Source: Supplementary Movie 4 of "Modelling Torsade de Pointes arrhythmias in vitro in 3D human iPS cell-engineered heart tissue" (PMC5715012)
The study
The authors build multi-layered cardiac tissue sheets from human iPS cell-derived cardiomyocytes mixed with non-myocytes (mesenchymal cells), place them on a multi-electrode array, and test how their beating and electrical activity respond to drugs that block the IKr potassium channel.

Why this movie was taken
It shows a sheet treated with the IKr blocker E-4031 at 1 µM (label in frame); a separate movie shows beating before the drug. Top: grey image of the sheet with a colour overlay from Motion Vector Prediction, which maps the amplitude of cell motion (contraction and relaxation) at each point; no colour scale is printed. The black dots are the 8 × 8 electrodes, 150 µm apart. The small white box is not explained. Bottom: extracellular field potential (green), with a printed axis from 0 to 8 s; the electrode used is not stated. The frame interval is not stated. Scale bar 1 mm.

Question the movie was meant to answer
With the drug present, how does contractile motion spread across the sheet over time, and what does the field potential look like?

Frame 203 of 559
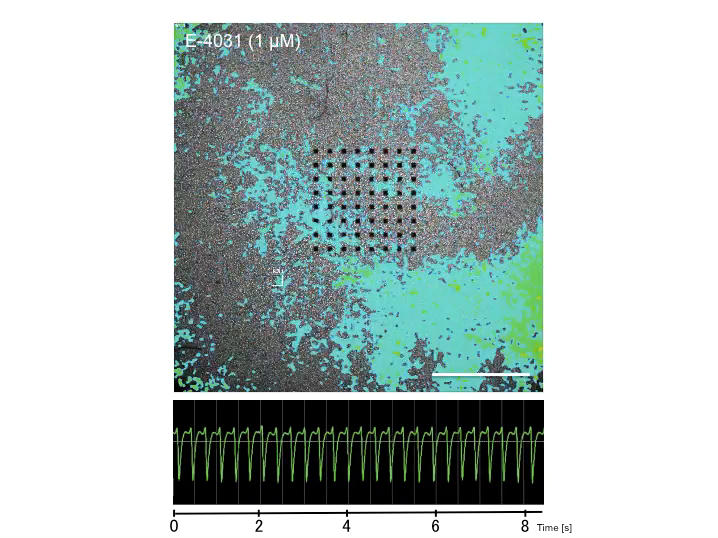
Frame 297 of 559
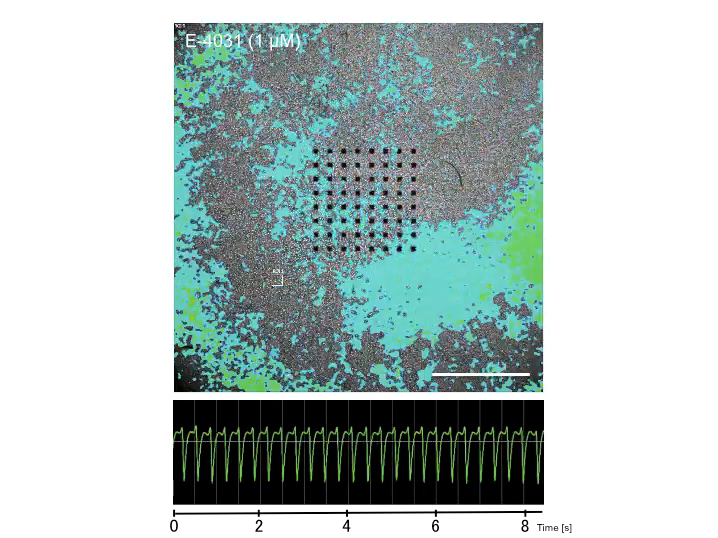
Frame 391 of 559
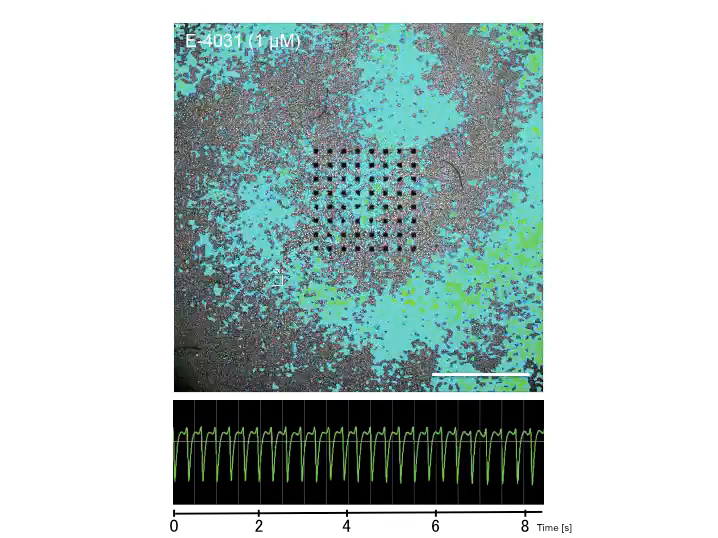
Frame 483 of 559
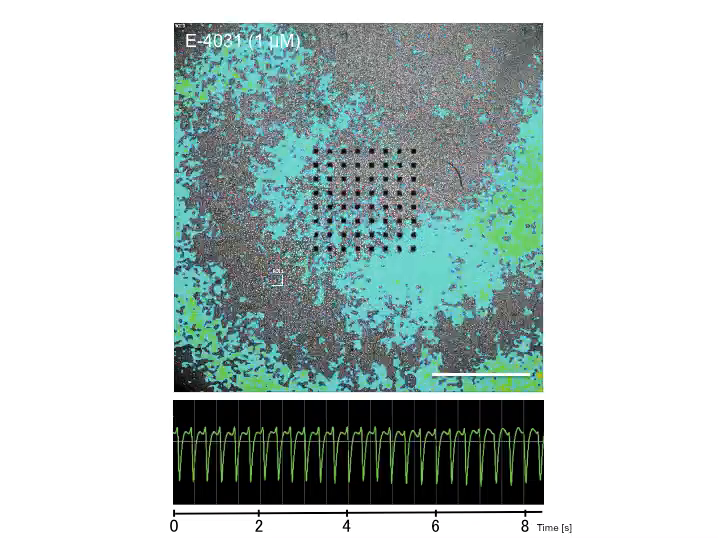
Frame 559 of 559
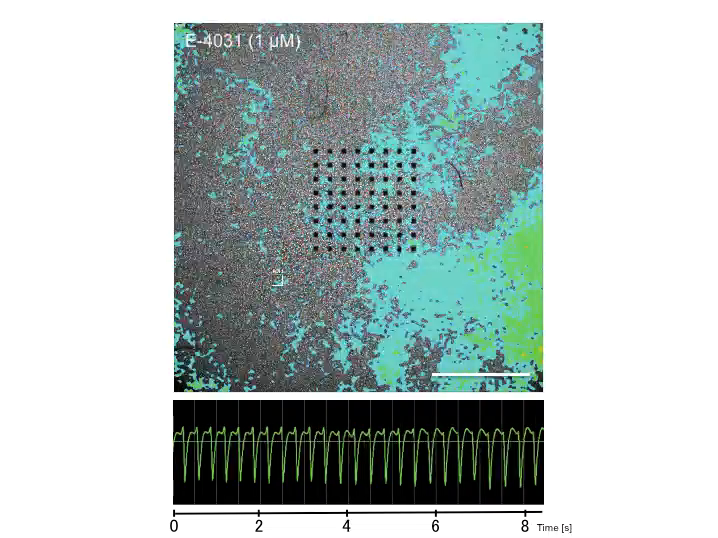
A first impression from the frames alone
The core makes a looping excursion and returns, but the field potential's new shape and longer interval stay. Seen: motion patterns leave their usual sequence around frames 335-431, then look like the early beats again by frames 463-559. Over the later traces, sharp positive peaks become rounded domes and the interval lengthens from about 0.32 to about 0.34 s, persisting to the end. Because the trace shows preceding seconds, the altered beats occupying its newer half in frame 559 place the onset roughly near frame 300, before or at the start of the clearest excursion. Inference: a progressive loss of excitability, slower conduction or longer recovery may have come first and loosened the core, rather than the core's movement causing the waveform change. Established: longer recovery or reduced excitability can make a spiral core meander. The order is not settled because the trace advances in half-second steps.

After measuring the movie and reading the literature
"Anchored" heart-tissue spiral wanders; electrical order unproven
In one movie of drug-treated human heart tissue, a spiral contraction wave labelled as anchored makes one wide loop and returns while the printed electrical trace changes and stays changed, but the timing between the two panels could not be established, so which came first is unknown.

What cannot be tested comes first: the order of events. That needs a shared clock, a known electrode and the other channels, and the movie gives none.

What is seen: a contraction wave turns around a centre beside the electrode array in human heart tissue given an IKr blocker. The authors call it anchored. Tracked from the colour overlay, the centre stays within about 0.33 mm of its usual place over frames 31-270. Once, at frames 292-416, it leaves that envelope, enters the array's top-left part, swings left and returns, reaching about 0.9 mm; at 431-550 its mean position is as before. Shuffled frames give no coherent track and four looped early beats give no such excursion. The printed trace also changes: 12 of its last 14 intervals exceed the longest of the 40 before, and the last 8 beats are domed, though the sharp peak partly returns in between. So both halves of the reader's description hold, for 1 event in 1 movie.

What is not established is how they line up. Motion repeats every 20.85 frames against 19.7 for the trace. In Movie 3, same layout, motion beats need a slower clock than the scroll gives, and only one of five candidate runs resembles them moderately, r 0.73. In Movies 5 and 6 the authors' arrow puts 'now' in mid-trace. Constant playback scaling could explain the mismatch in Movie 4 alone. On the reader's alignment the trace would lead by about one beat, below the display step.

Some results go against my ordinary reading. The far-field motion period is long just before the excursion (22.65 frames), short during it, and longer again at 420-540 (22.55, 21.56, 21.0, against about 20.6 early), an order like the trace's. A site at the array's top-left also stays slow. The far-field lag scan peaked at r 0.57 with the trace change leading by more, untested against surrogates, and the array-site scan's best, 0.82, exceeded all 15 surrogates, at an inconsistent lag. A real slowing is therefore possible.

I still favour a weakly held, meandering spiral whose movement alters what one electrode sees, because the paper states and plots that coupling. For this trace it is inferred. Excitability, conduction and recovery were not measured. What remains new is small: a wide excursion and return in a movie presented as anchored, with the proposed cause left open.

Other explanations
1. Loss of excitability or longer recovery came first and loosened the core (first reader), about 18%. For: on right edge = 'now', interval and peak change at nominal frame 268, 24 frames (about one beat) before the core leaves its envelope; points (b) and (c) above; in the far-field lag scan (-40 to 60 frames) the best r, 0.57 at -35, would make the trace change lead by still more. Against: at zero lag r is only 0.13 far-field and at most 0.41 at array sites; the 0.57 was not tested against surrogates and lies near the scan's edge; 24 frames is under one display step and within filter blur; excitability, conduction speed and recovery were not measured.
2. Panels not time-locked, or played at different speeds, so the two events may not be paired, about 60% (compatible with the best reading). For: period mismatch in Movie 4; in Movie 3 motion intervals of 121, 132, 138, 158 frames need 1.58-1.68 frames per px against about 1.35 from the scroll, and correlate at -0.97, -0.44, -0.37, 0.73, 0.57 with the five candidate runs of four trace intervals; in Movies 5 and 6 (2 of 2 viewed) the authors mark 'now' mid-trace. Against: a constant playback scaling would explain 5.8% alone; one Movie 3 run reaches r 0.73; Methods describe simultaneous recording; point (b).
3. Lasting change of activation direction at that one electrode, about 15%: untestable with one unidentified channel.
4. Tracking or overlay artefact as the source of the excursion, under 5%: against it, shuffled and looped controls and visibly different frames 369-413.

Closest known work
Nearest, opened in parts: PMC5715012 (source): same kind of preparation, drug and core-to-EFP coupling; what is left is that this movie, presented as anchored, contains one wide excursion and return. PMC10363137 (opened in parts): simulations separating anchored from meandering spirals by single-site signals; no iPSC tissue and no excursion-and-return in the passages read. Abstract openings only, from search: PMC4234245 (electrograms at rotor pivots, simulation); PMC6195347 (spiral cores dragged by light in rat atrial monolayers, imposed not spontaneous); PMC10948600 (review of TdP mechanisms). Four searches gave no paper on waveform change preceding a core excursion; this is a limited search.

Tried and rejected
Right edge = 'now' as a basis for order: not accepted (r 0.13 far-field; at most 0.41 at 16 array sites). Best-lag alignment: r 0.82 on 18 beats against 15 surrogate maxima of 0.64-0.77, above all 15, but with a fixed 5.8% stretch and the lag putting the right edge at motion frame 400, inconsistent with the far-field best lag of -35 and so not accepted as an alignment. Second-harmonic phase gave several extra singularities. Single-window winding as a detector failed its shuffle control.

